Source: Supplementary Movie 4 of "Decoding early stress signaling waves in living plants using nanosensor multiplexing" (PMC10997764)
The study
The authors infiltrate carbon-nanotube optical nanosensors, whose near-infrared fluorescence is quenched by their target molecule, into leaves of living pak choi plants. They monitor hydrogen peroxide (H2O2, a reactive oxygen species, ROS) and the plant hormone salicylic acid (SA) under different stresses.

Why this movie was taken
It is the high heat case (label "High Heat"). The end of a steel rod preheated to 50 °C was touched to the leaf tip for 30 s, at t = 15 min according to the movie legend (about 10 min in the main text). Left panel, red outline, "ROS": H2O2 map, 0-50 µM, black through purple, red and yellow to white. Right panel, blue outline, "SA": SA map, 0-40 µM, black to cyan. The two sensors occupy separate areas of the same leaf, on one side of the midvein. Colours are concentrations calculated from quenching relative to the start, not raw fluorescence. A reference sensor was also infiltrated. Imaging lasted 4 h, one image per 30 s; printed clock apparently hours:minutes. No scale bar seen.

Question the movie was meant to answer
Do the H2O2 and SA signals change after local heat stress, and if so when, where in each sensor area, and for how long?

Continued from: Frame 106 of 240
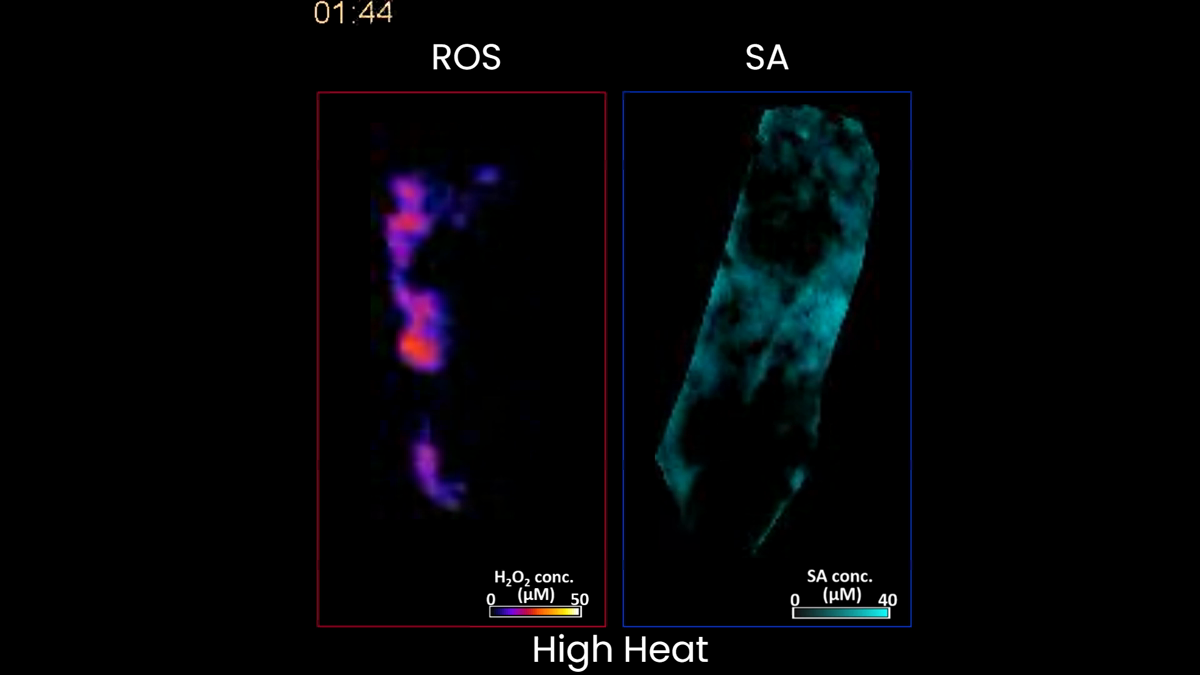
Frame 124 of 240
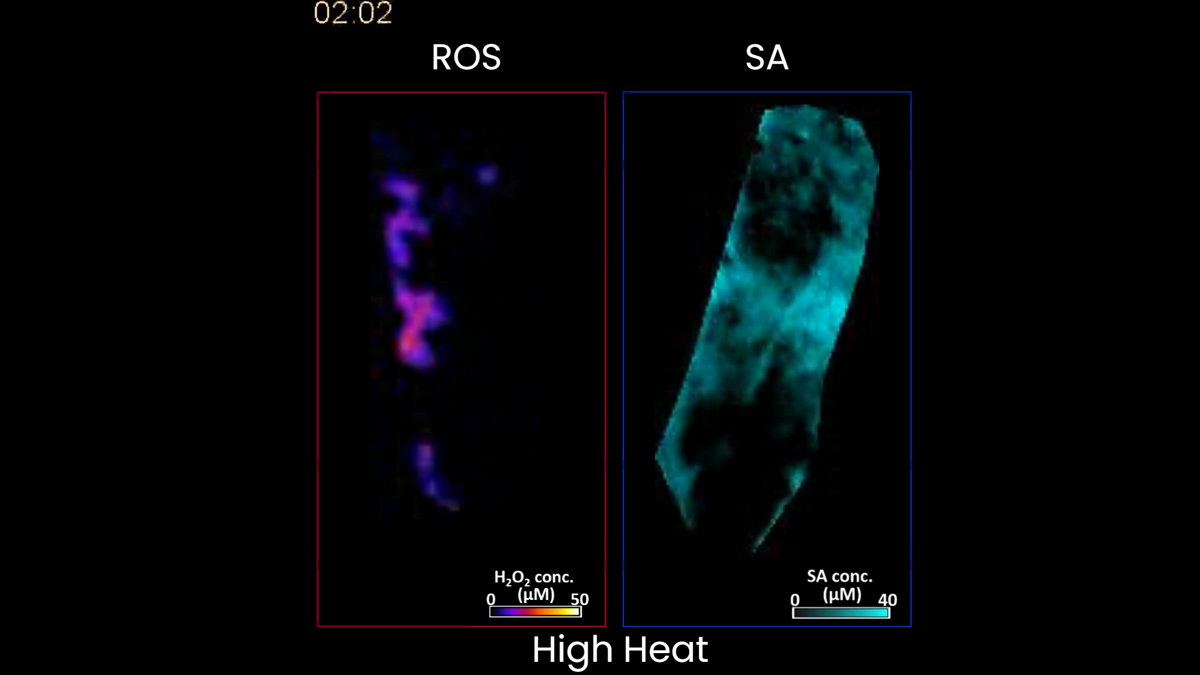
The leaf's second H2O2 rise now reverses, while SA climbs to a new level. From 01:44 to 02:02 the upper tissue falls from roughly 20 to 13 µM and the lower crescent from about 15 to 6 µM. The central focus stays strong until about 01:56, then drops to just under 20 µM. This staggered fading, mostly in place, fits catalase and peroxidases overtaking weakening local production, though slow optical drift is not excluded.

SA rises from about 24 to 30 µM at its strongest, mostly between 01:50 and 01:55, and the middle band strengthens right across to the opposite edge. The climb is jerky: SA jumps at 01:50, falls back by 01:52, jumps again, and dips at 02:01 before recovering. Those minute-scale swings are probably optical, but the level reached is well above the steady one before 01:43. Synthesis or release exceeding conjugation could produce that net gain, though a lasting baseline shift could too. Faint signal inside both dark zones suggests that at least some tissue there holds working sensor.

The opposite trends argue against one drift shared by both sensors. They do not show that SA drives H2O2 removal, because the two signals come from separate tissue.

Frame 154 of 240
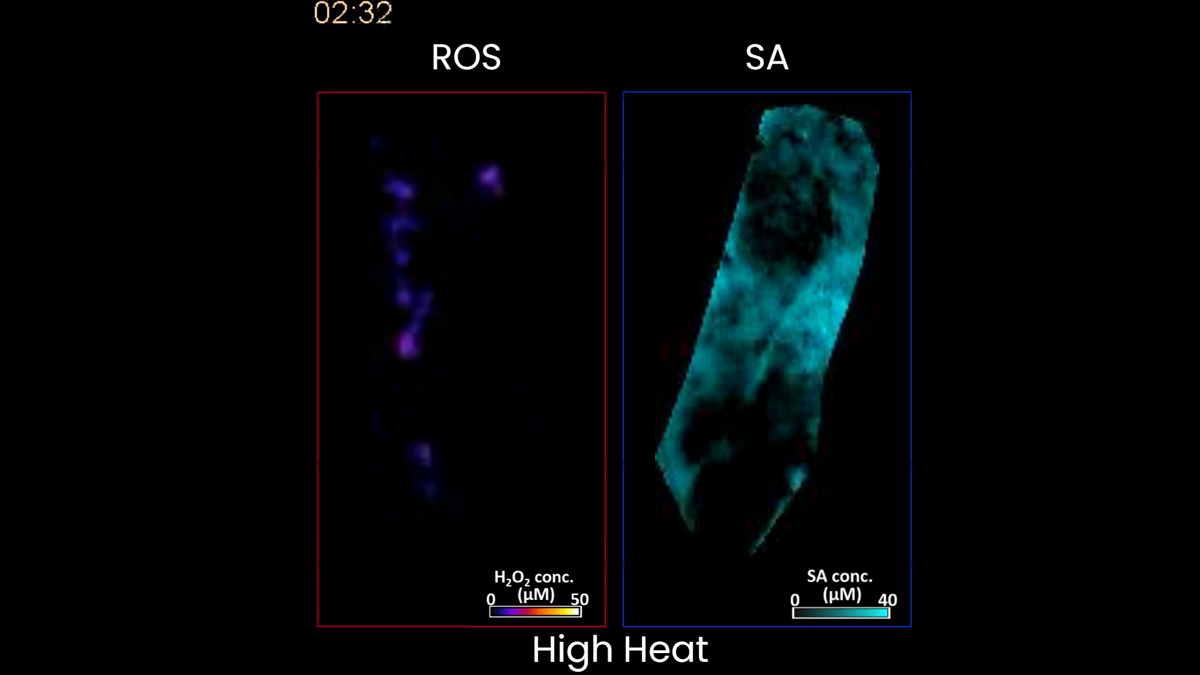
Most of the sampled leaf tissue is now clearing its second H2O2 rise, with removal outpacing production almost everywhere. The fall is fastest between about 02:07 and 02:17 and then slows, leaving roughly 7 µM in the upper tissue, now broken into separate foci, and about 5 µM in the lower crescent. Catalase and peroxidases working on a weakening RBOH or chloroplast source would give this slowing decline. The central fork thins, while its foot holds near 8-10 µM.

One small spot across from the upper tissue instead holds and gains slightly, to about 8 µM. Uniform baseline drift cannot explain that; local ROS production could, as could slight leaf bending.

SA first climbs to about 35 µM at its strongest by 02:22, then falls to about 28 µM by 02:28 and stays there, losing about a quarter of its average. Conjugation outpacing synthesis could lower SA, but the fall begins with a drop across the whole sensor area at 02:23. The SA maps of the wounded and infected leaves drop at that same time point, so at least this first step probably comes from the recording or its correction. Even so, the SA signal outlasts most of the H2O2 signal.

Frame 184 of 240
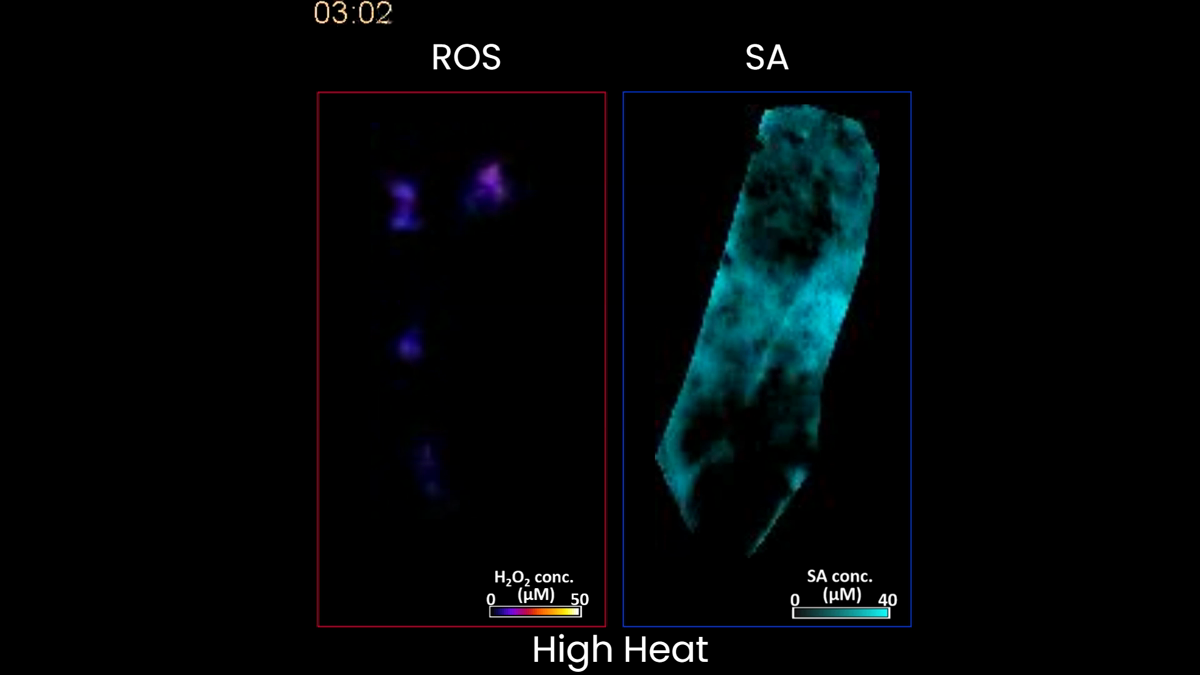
The leaf keeps clearing H2O2 from its central and lower tissue, while a small late rise persists at the upper end of the ROS sensor area. The central fork is almost gone by 02:52, leaving only its foot at about 5-8 µM. The lower crescent fades to below 5 µM. Catalase and peroxidases probably now exceed a nearly spent source there.

The spot opposite the upper tissue grows to about 10-14 µM, mostly after 02:49, and widens. The upper tissue first fades, then its two remaining foci strengthen and join between 02:52 and 02:58, to about 8 µM. Local RBOH or chloroplast production could explain this, but both upper sites gain together while the centre does not, so slight leaf tilt remains a rival.

SA regains a little, from about 28 to 31 µM at its strongest, with its pattern unchanged. Synthesis or release may slightly exceed conjugation, but slow recovery of the sensor baseline after the 02:23 drop would look the same.

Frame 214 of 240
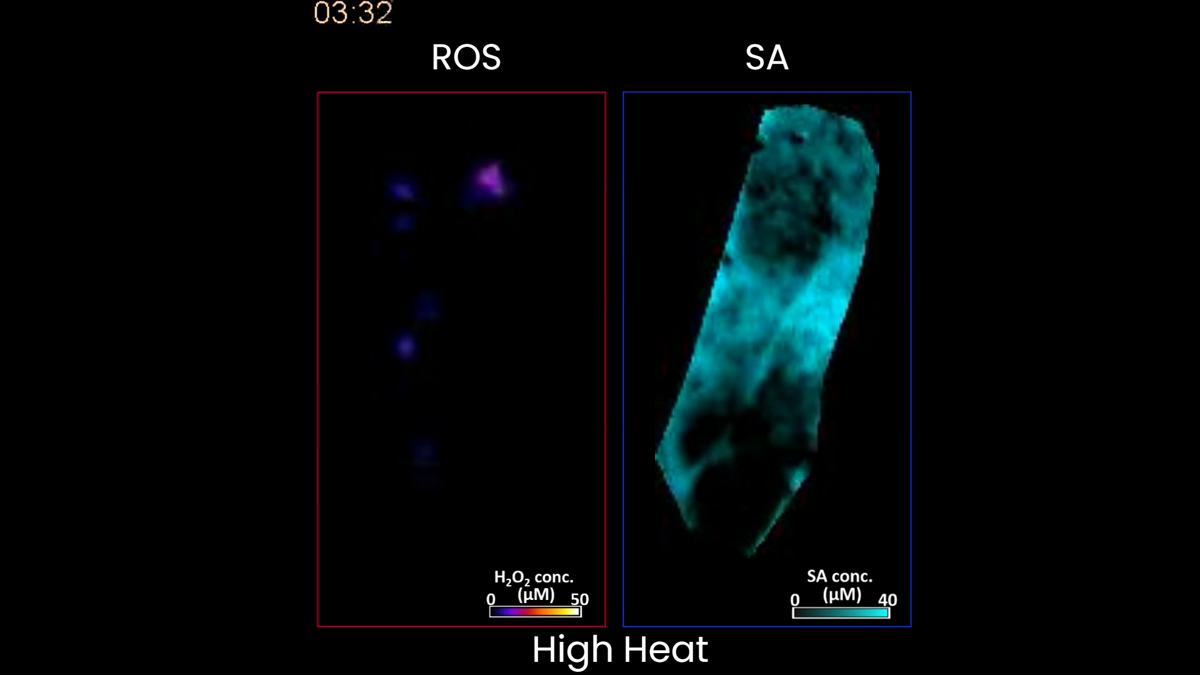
The leaf has now cleared nearly all of its H2O2 response, while SA begins to climb again more than three hours into the recording. The upper tissue loses its late gain by about 03:13, splitting into two foci near 5 µM, so that gain was not lasting renewed production. The lower crescent is barely detectable and the central foot stays near 5-10 µM, as expected if scavenging has returned most tissue close to its starting level. Only the spot opposite the upper tissue holds, near 15 µM. With its neighbour fading, local RBOH or chloroplast production could sustain it, but a fixed optical offset could too.

SA creeps upward and then strengthens faster after about 03:28, to about 36 µM at its strongest in the middle band, and the upper dark zone partly fills, so its plateau was not an endpoint. Continued synthesis or release exceeding conjugation would fit. However, strong and weak tissue gain together in the same pattern, so baseline drift remains a rival.

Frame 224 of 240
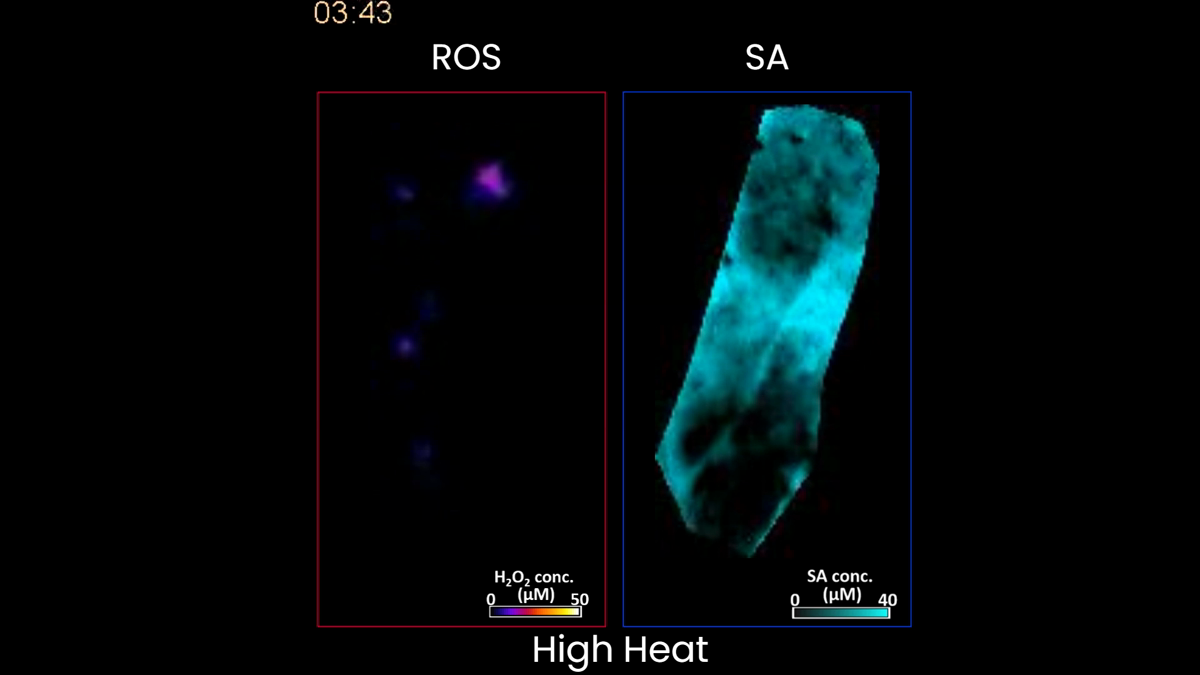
The leaf's SA signal keeps climbing almost four hours into the recording, with only small residues of H2O2 left. The strongest part of the middle band comes within 1-2 µM of the 40 µM top of the scale by about 03:40, and a small part touches it, so any further rise there would be hidden. Faint SA now also appears through much of the lower dark zone, so more of that tissue holds working sensor than its earlier darkness suggested. Continued synthesis, or release from stored glucosides, in excess of conjugation would explain the gain. Most of it is gradual, which suits hormone accumulation, but the last third comes in one step at 03:41. Strong and weak tissue rise together throughout, so a baseline shift in the SA sensor is at least as likely.

H2O2 does not rise with it. The upper tissue loses one of its two foci by about 03:35, consistent with continued scavenging, and the central foot stays near 5 µM. The spot opposite holds near 15 µM, still either a small local source or a fixed optical offset.

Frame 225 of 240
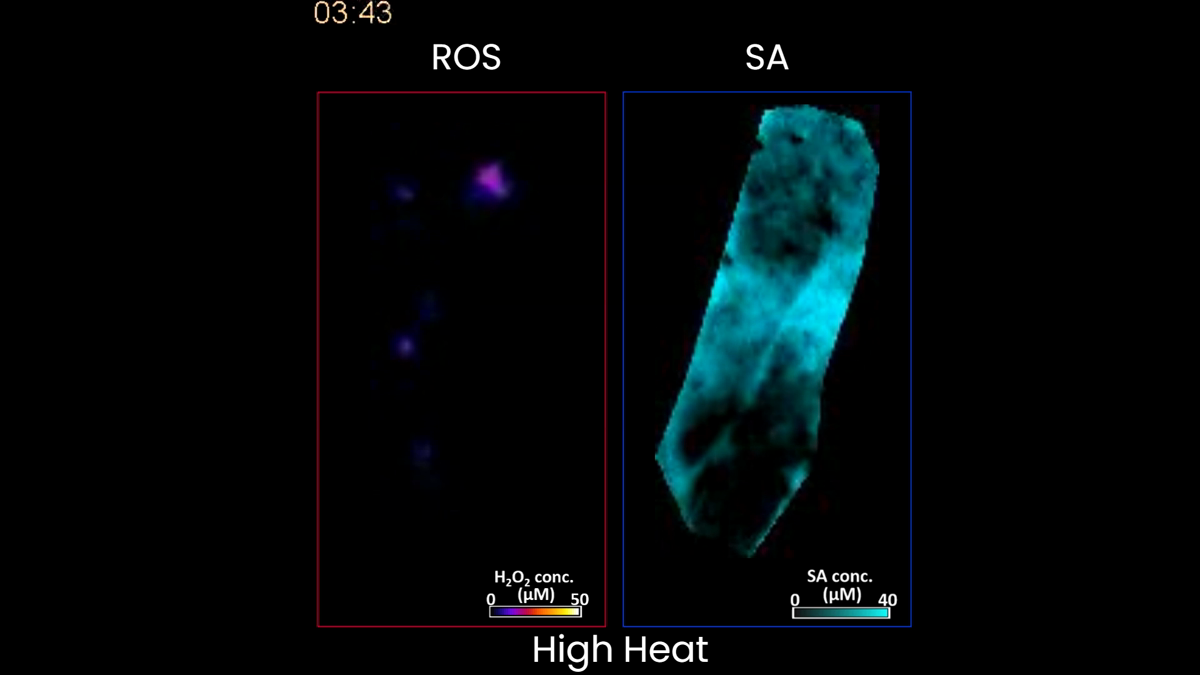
The leaf's SA and H2O2 chemistry probably did not change much between these two images, which carry the same printed clock, 03:43. SA reads lower across nearly the whole sensor area, losing about an eighth of its average. The middle band backs away from the 40 µM ceiling, and faint signal in the lower dark zone nearly halves, while the pattern stays the same. Conjugation of SA to glucosides would hardly act in step across so much tissue within about a minute, so a fluctuation in sensor brightness or in the reference correction is more likely. That weakens any reading of the faint lower signal as a real SA gain, and the last step of the rise, at 03:41, needs similar caution.

H2O2 is unchanged: the spot opposite the upper tissue holds near 15 µM and the other residues stay at or below about 5 µM. The dip is therefore confined to the SA sensor, and no new ROS response accompanies it.

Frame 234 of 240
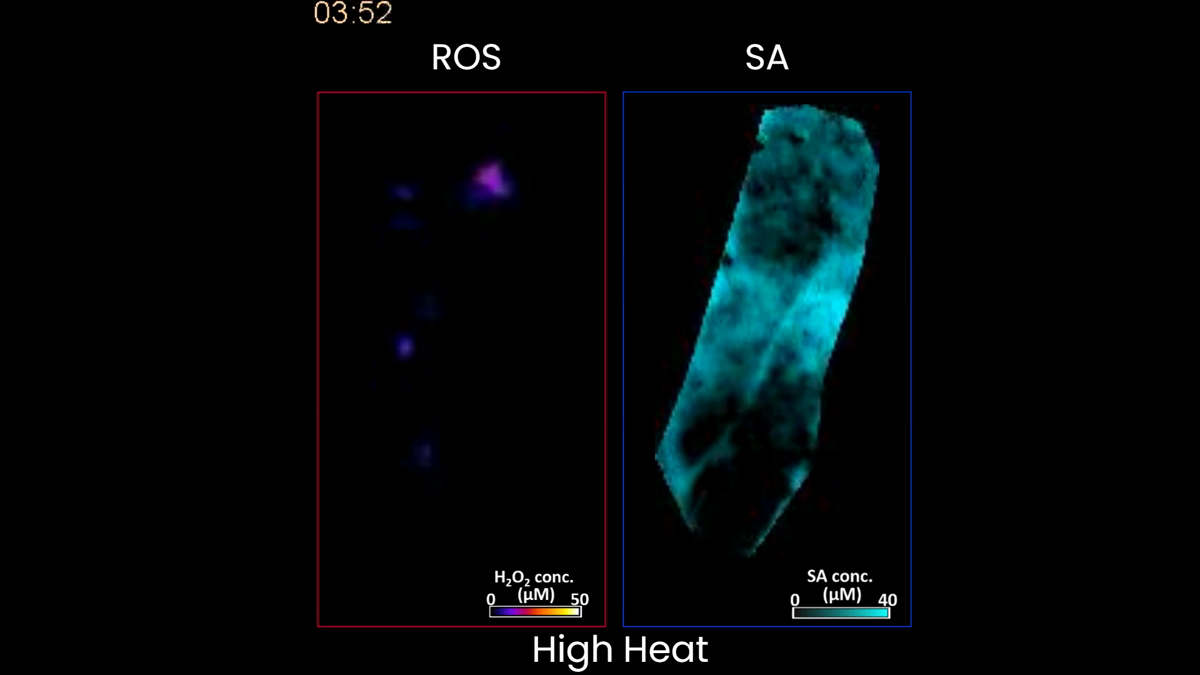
The leaf shows no new stress response: H2O2 stays at its late residue, and SA settles at a lower level than its 03:41 to 03:43 high. SA keeps falling until about 03:46, by roughly 4-5 µM in the middle band, then stays flat. Its strongest part now reads about 36 µM, and the faint signal at the lower end is almost lost. Conjugation to glucosides slightly exceeding synthesis or release could lower SA, but it would not stop so abruptly. A quick drop to a steady level, with the pattern keeping its shape while the weakest tissue drops out, is what a baseline shift would produce. The 03:43 dip has not rebounded, so it was more than a momentary flicker, and the late SA climb looks less secure.

The second upper H2O2 focus, whose loss by 03:35 I took as continued scavenging, returns faintly from about 03:46, so it was probably hovering near the detection limit. The central foot stays near 6 µM and the spot opposite near 15 µM. Such steadiness fits either slow local production matched by catalase and peroxidases, or a fixed optical offset.

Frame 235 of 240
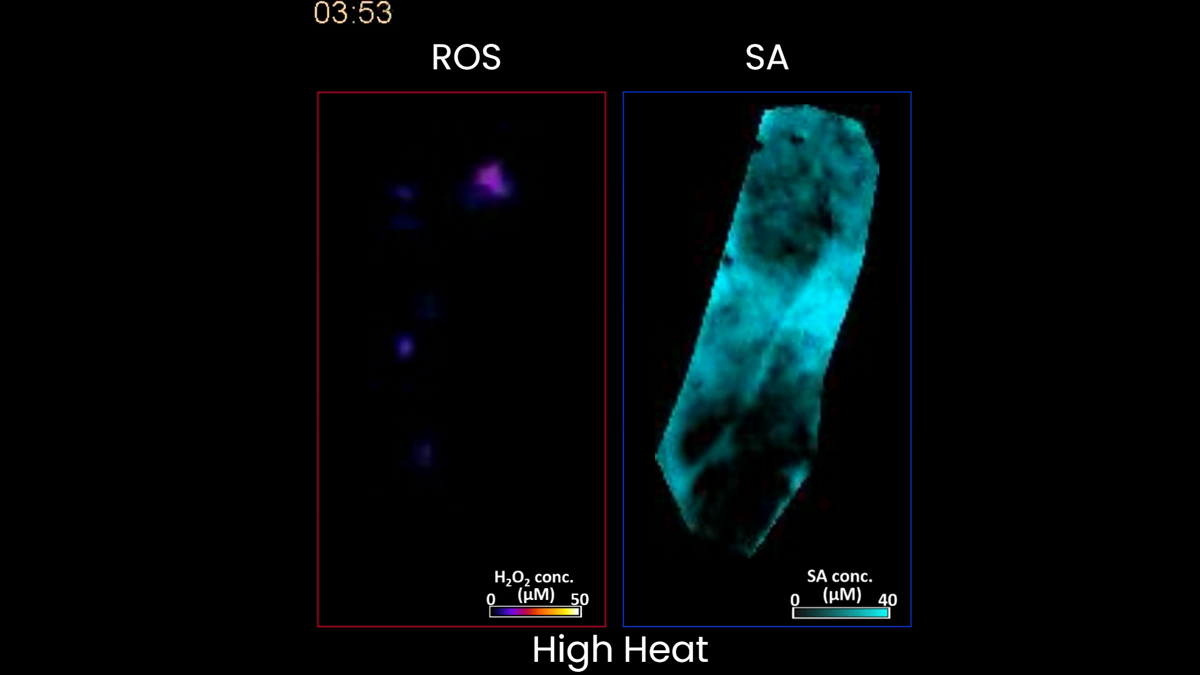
The leaf probably did not make this much SA in a minute; the SA sensor's baseline or reference correction more likely stepped up. Between 03:52 and 03:53 SA rises through nearly all of the sensor area, by about 3-4 µM in weak and strong tissue alike, and faint signal returns at the lower end. The upper dark zone gains as much as tissue that was already strong, except where the middle band nears the 40 µM ceiling and cannot show more. New synthesis, or release from glucosides, would hardly act in step and by almost the same amount across so much tissue, whereas a nearly uniform offset in the sensor reading would.

The step also brings SA back almost exactly to its 03:41 to 03:43 level. The sensor therefore seems to switch between two readings, and my suggestion that conjugation was slightly exceeding synthesis or release now looks weaker. SA remains high overall, but its late ups and downs are not reliable hormone dynamics.

H2O2 is unchanged at its few residual spots, so no new ROS response accompanies the SA step.

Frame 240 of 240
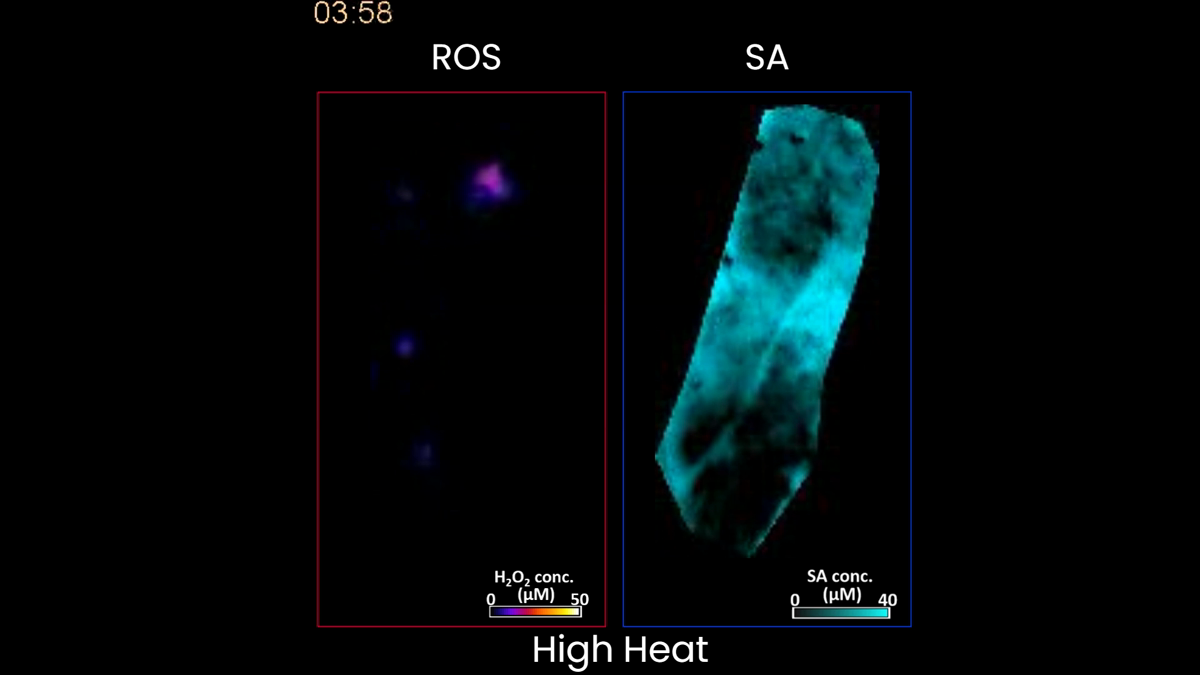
The leaf ends the recording with its H2O2 response almost cleared and its SA signal still high. The weakest H2O2 residues fade last: faint signal above the central foot is gone by 03:56, and by 03:58 one upper focus is lost and the other is barely detectable. Catalase and peroxidases could be finishing the removal, but these foci have come and gone near the detection limit before. The spot opposite stays near 15 µM, so a small sustained source or a fixed optical offset remains possible there.

SA holds its 03:53 level and pattern, so that step was not a flicker, though its abruptness still suggests a baseline shift.

Over the whole movie, H2O2 rises early, partly recovers, rises again and mostly clears by about three hours, while SA builds later and does not return to its start. This fits transient ROS production and slower hormone accumulation. Heat as the cause, and any causal link between the two, would need an unheated control and targeted tests.

